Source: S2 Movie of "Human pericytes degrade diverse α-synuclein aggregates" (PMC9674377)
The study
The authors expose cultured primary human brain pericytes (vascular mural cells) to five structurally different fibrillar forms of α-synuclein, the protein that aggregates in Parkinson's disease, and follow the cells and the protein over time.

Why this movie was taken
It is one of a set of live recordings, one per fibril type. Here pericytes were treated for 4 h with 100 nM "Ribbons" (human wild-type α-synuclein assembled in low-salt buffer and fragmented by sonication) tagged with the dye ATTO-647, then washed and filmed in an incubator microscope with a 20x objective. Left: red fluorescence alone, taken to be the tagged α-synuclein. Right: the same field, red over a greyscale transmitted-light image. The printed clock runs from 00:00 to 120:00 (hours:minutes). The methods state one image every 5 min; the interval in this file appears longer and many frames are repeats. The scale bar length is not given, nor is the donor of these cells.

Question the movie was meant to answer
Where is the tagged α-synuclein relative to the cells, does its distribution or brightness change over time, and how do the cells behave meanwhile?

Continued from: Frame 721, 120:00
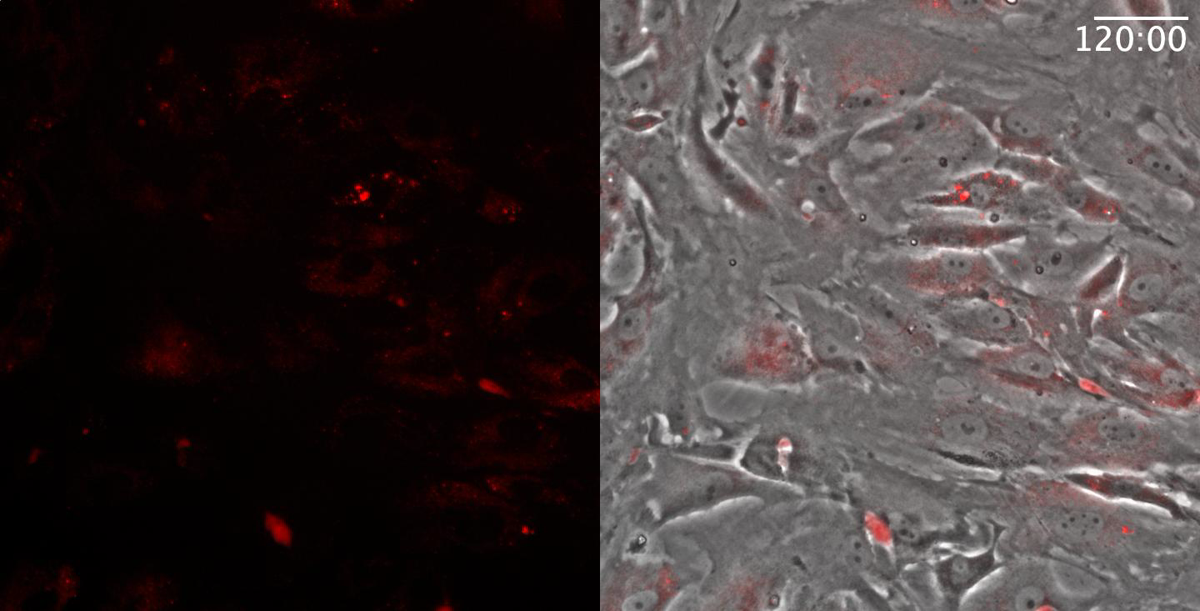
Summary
Pericytes captured Ribbons during the 4 h pulse and carried the label as grains while moving, contracting and dividing. At 00:00 the label lay in uneven grains and clumps over spread cells. It rose more than threefold in four hours, peaked near 23:00 and by 15:00 usually ringed nuclei, probably in late endosomes and lysosomes. Cells alternated between spindles and flat sheets within an hour or so; grains crowded and brightened, then spread and dimmed, so shape alters apparent load. Cells that touched and parted kept distinct loads. Division was frequent, with two bodies seen at 06:00, 06:40, 11:20, 23:40, 33:20, 44:00, 49:40, 53:40, 82:40 and 90:20, among others; label usually went to both daughters. Label in view fell by about half between 24 h and 60 h, then levelled off as fine, dim grains, apart from one cell with persistent large spots. Cells later crowded together; a gap torn between 107:20 and 110:00 was mostly closed by 120:00. Dilution, cell departure and retention act together, probably with slow processing.

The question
The movie answers this partly. Location is fairly clear: most label moves with cells as perinuclear grains (20:40, 26:00), favouring internalised cargo, while some smooth bodies stay outside or adherent. Without membrane or lysosome markers the compartment is inferred, although earlier work found partial overlap with LAMP-1 and lysosomal degradation in human pericytes (PMC9569325). Distribution changes from clumps to rings, caps and bands. Brightness rises early, peaks near one day and ends about 60% lower. A smooth body near the lower edge stays nearly constant from 36 h to 120 h, which argues against bleaching or focus if it carries the same dye. About a quarter of the label at 24:00 sat in one binucleate cell that then largely left, and many cells divided. One cell that did not visibly divide held a similar total from about 20:00 to 67:20, then lost only a modest part. Degradation is therefore not demonstrated by the falling field signal. The cells stay motile and divide, without widespread death in this field. Without an untreated control, none of this behaviour can be attributed to Ribbons.

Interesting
1. One lineage keeps large, bright spots from about 44:20 to 120:00 while neighbours dim, and they show no clear loss after 67:20. Its lysosomes may have fused or stalled. Persistence is well supported, the mechanism uncertain. LAMP1 labelling, a cathepsin activity probe and fibril-conformation antibodies could test it.

2. Division dilutes the load and can share it unequally. At 82:40 the spotted cell divides, and nearly all bright spots go to one daughter although total label is almost evenly split; at 49:40 one daughter takes the bright clump and about two thirds of the label. At 06:00 and 33:20 the split is nearly even. Unequal spot inheritance is clear in these cases, but chance placement of a clustered cargo could explain it. Many tracked divisions, three-dimensional label sums and a division block could test this.

3. Smooth labelled bodies resist uptake. The body near the lower edge was already present as a smooth clump at 00:00, was carried among cells, and stays bright as cells pass it. A smaller piece crosses a pericyte between 30:20 and 35:20. They may be aggregates or cell remnants too large or firmly attached to engulf, or autofluorescent debris. Lack of lasting engulfment is fairly secure, their identity is not. Spectral imaging, α-synuclein staining and an untreated control would help.

